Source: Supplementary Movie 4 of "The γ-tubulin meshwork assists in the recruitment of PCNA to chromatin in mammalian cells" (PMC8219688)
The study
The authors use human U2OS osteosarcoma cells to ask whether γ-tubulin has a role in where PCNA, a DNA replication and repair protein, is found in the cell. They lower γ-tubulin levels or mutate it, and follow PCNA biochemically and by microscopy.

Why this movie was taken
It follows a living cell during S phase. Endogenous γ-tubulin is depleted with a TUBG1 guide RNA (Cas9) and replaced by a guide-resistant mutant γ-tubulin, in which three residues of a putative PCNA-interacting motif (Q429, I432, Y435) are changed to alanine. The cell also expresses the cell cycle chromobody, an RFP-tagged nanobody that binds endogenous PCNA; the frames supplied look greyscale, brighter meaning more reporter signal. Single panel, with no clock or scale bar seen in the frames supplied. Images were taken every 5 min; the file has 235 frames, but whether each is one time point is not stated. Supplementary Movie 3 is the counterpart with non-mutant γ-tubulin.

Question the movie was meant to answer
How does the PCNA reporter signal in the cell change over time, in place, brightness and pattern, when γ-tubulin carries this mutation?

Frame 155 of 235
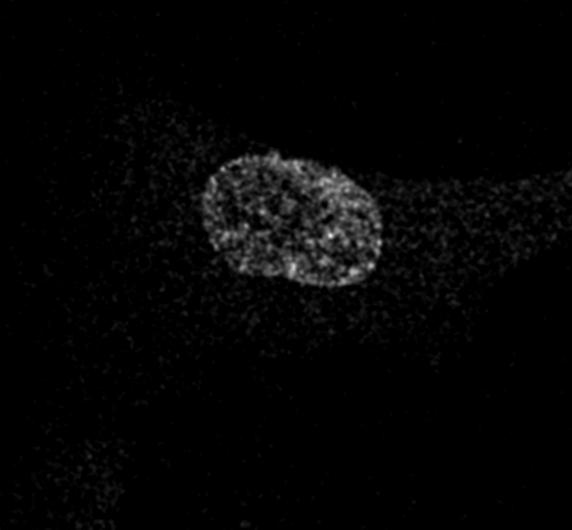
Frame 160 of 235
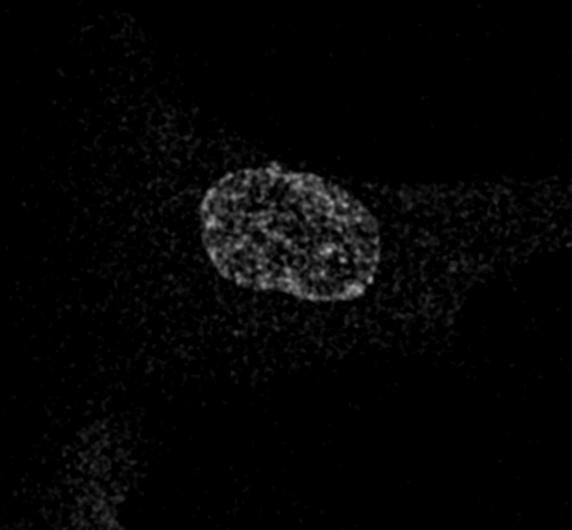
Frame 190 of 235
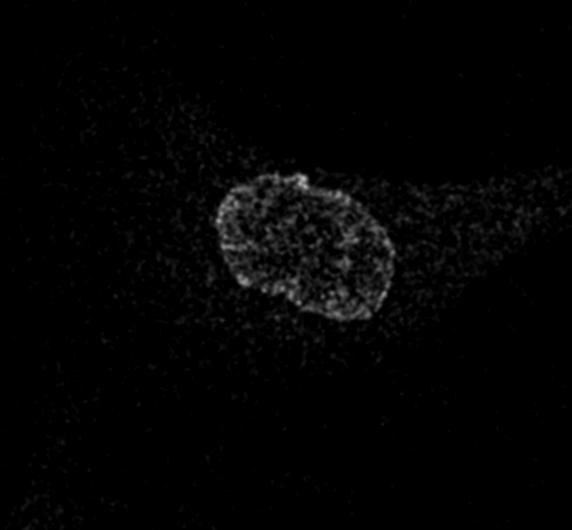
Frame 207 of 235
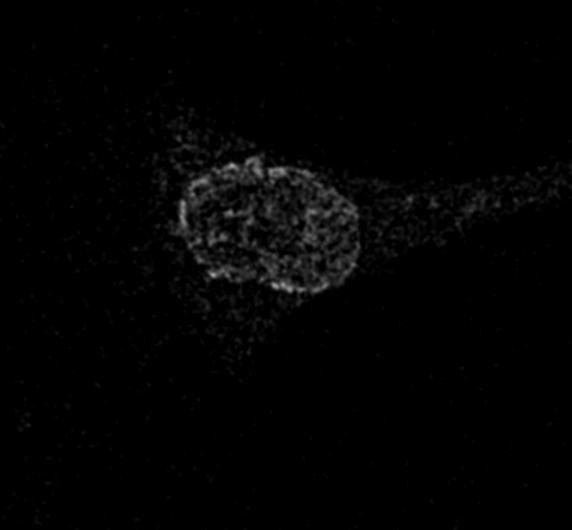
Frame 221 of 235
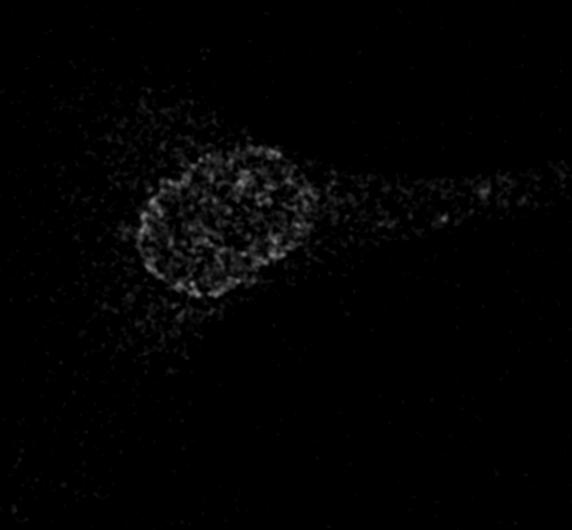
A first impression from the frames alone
Long-lived PCNA rim revealed by selective interior loss. Seen: a thin, fairly continuous rim outlines the nucleus for about 5 h, clearest in frames 168-214, while the interior dims first. It is thin and line-like for much of this time, rather than thick patches. Established: peripheral heterochromatin replicates in mid to late S. Inference: the rim may be peripheral forks that last unusually long, or PCNA held at the lamina or envelope independently of replication, perhaps through an altered γ-tubulin-lamina relationship. A mid-plane section could add to the edge contrast, but five hours through rotation and translation makes focus alone a weak explanation.

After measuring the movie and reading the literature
PCNA ring at nuclear edge probably ordinary replication
In one cell with mutant γ-tubulin, a replication-protein reporter really does form a thin ring at the nuclear edge for over six hours while the centre dims, but the one control cell that could be measured makes a ring for about as long in the same order, so the ring is probably the normal shift of DNA replication to the edge; what this mutant cell lacks is the large inner spots and a clean end.

What cannot be tested here comes first: there is one mutant cell, one plane, and no EdU, lamin stain or FRAP, so cause and mechanism are untested.

The ring is real in that cell. Signal about 5 px inside the nuclear edge rises from roughly 1.5 to about 2.3 times the interior and stays above 1.7 from frame 154 to 233, about 6.6 h if each frame is 5 min. The interior falls 43% while the edge falls 14%. Registered averages show a thin, nearly continuous line.

It is probably not special to the mutant. In Movie 3 the one measured control cell follows the same order, interior down 35% and edge down 12%, with an edge excess above 1.35 from frame 123 to 201, about 6.5 h. Fig. 7a shows an unremarked peripheral bead ring, perhaps in that same cell. In 15 HeLa cells a PCNA chromobody moved to the nuclear periphery in late S for about 4 h. Duration and interior-first loss therefore do not require an anchor at the lamina. Against this, Movie 2 and the non-mutant cell of Fig. 5c show no strong ring, so not every control shows it.

Three apparent differences remain. Smoothness does not survive: the mutant rim has less repeatable beading (0.076 against 0.122-0.135), but the control degraded to the same frame-to-frame correlation reads 0.080. Contrast is insecure: the ratio is higher (2.36 against 1.64), but the absolute edge excess is smaller, about 29-38 against 41-51 units, and a baseline difference of 20-30 units would close much of the gap. The firmest difference, still one cell against one, is that the mutant builds no large interior foci and has not cleared by the end, whereas the control does both. The paper already reports smaller foci and slow replication in this mutant, and the mutant cell in Fig. 7b shows mainly puncta, faint by 740 min, so a lasting ring may not be typical.

Processing alone does not make the ring: simulated rolling-ball subtraction gives at most 1.13 and the diffuse control nucleus reads 1.10-1.13. The outer edge does sharpen, so a focus shift may add contrast. Envelope anchoring stays open, as γ-tubulin is linked to lamin B and PCNA to lamins, but the rim pattern is not measurably static (noise-limited).

I rate this a known S-phase pattern in a slow, weak-signal cell. EdU with lamin staining in 3D, in several mutant cells, would decide.

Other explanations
1) PCNA or nanobody held at the lamina/envelope independently of replication (about 12%; direct test not possible here). For: line-like ring, no clean end; γ-tubulin reported to recruit lamin B, PCNA reported to bind lamins. Against: the control cell has an edge excess that vanishes at S-phase end, so no mutant-specific anchor is needed. Detrended rim correlation above null falls in the mutant from 0.14 (5 min) to 0.06 (30 min) and 0.01 (2 h); control 0.44, 0.20, 0.05. The mutant is too noisy to exclude a stable fraction.
2) Peripheral forks that stall or last unusually long (about 10%). For: slow forks in the paper, ring uncleared at the end. Against: duration is about the same in the control (with a lower threshold), and hydroxyurea-slowed HeLa cells lost ordered peripheral accumulation.
3) Focus or processing as the main cause (about 8%; likely a contributor to contrast). For: outer half-width sharpens from 5-6 to 3 px, as a shift to mid-nucleus would give. The ratio is also sensitive to any constant baseline removed: taking 20-30 units off the control gives 1.8-2.1, and adding 20-30 to the mutant gives 1.6-1.8, so the 2.3 against 1.6 contrast may not be biological. Against: simulated rolling-ball subtraction of a uniform disc gave only 1.02-1.13, the diffuse control nucleus reads 1.10-1.13, and a constant offset cannot make a rim where none exists. Uniform bleaching cannot give -43% and -14%.

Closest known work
Nearest: PMC3447815 (opened): PCNA chromobody in HeLa; same: signal shifts from interior/nucleoli to nuclear periphery in late S and stays about 4 h. Differs: cell type, no γ-tubulin mutation, discrete peripheral foci that resolve before G2. Left as new: only that in one γ-tubulin-mutant cell the edge pattern appears without large interior foci and has not cleared by the end.
PMC8219688 (source, opened): control bead ring in Fig. 7a, mutant with smaller foci and slow S; no rim analysis.
PMC5120601 (opened): PCNA-lamin A/C binding disturbed by prelamin A in U2OS with fork stalling; relevant to the anchoring rival; no PCNA rim in the passages read.
PMC6468392 (opened): review, γ-tubulin recruits lamin B to the envelope; not about PCNA in the passages read.

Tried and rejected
Rolling-ball halo as sole source (1.02-1.13). Bleaching (unequal loss). Duplicate frames (none).
A smoother mutant rim as a real difference, tested in a check: repeatable high-frequency rim CV is 0.076 in the mutant (155-230) against 0.122-0.135 in the control, but adding noise to the control until its lag-1 correlation matches (0.36-0.39 against 0.37) lowers it to 0.080-0.081. Smoothness is therefore not shown; the claim is dropped. In the same call the ratio output was NaN, so ratios come from checks.
An early persistence test with the radial gradient left in (0.48 to 0.44 over 30 min) suggested a static mutant rim; dropped, because that gradient inflates it and the detrended test did not support it. Early profile runs failed and were redone (18).

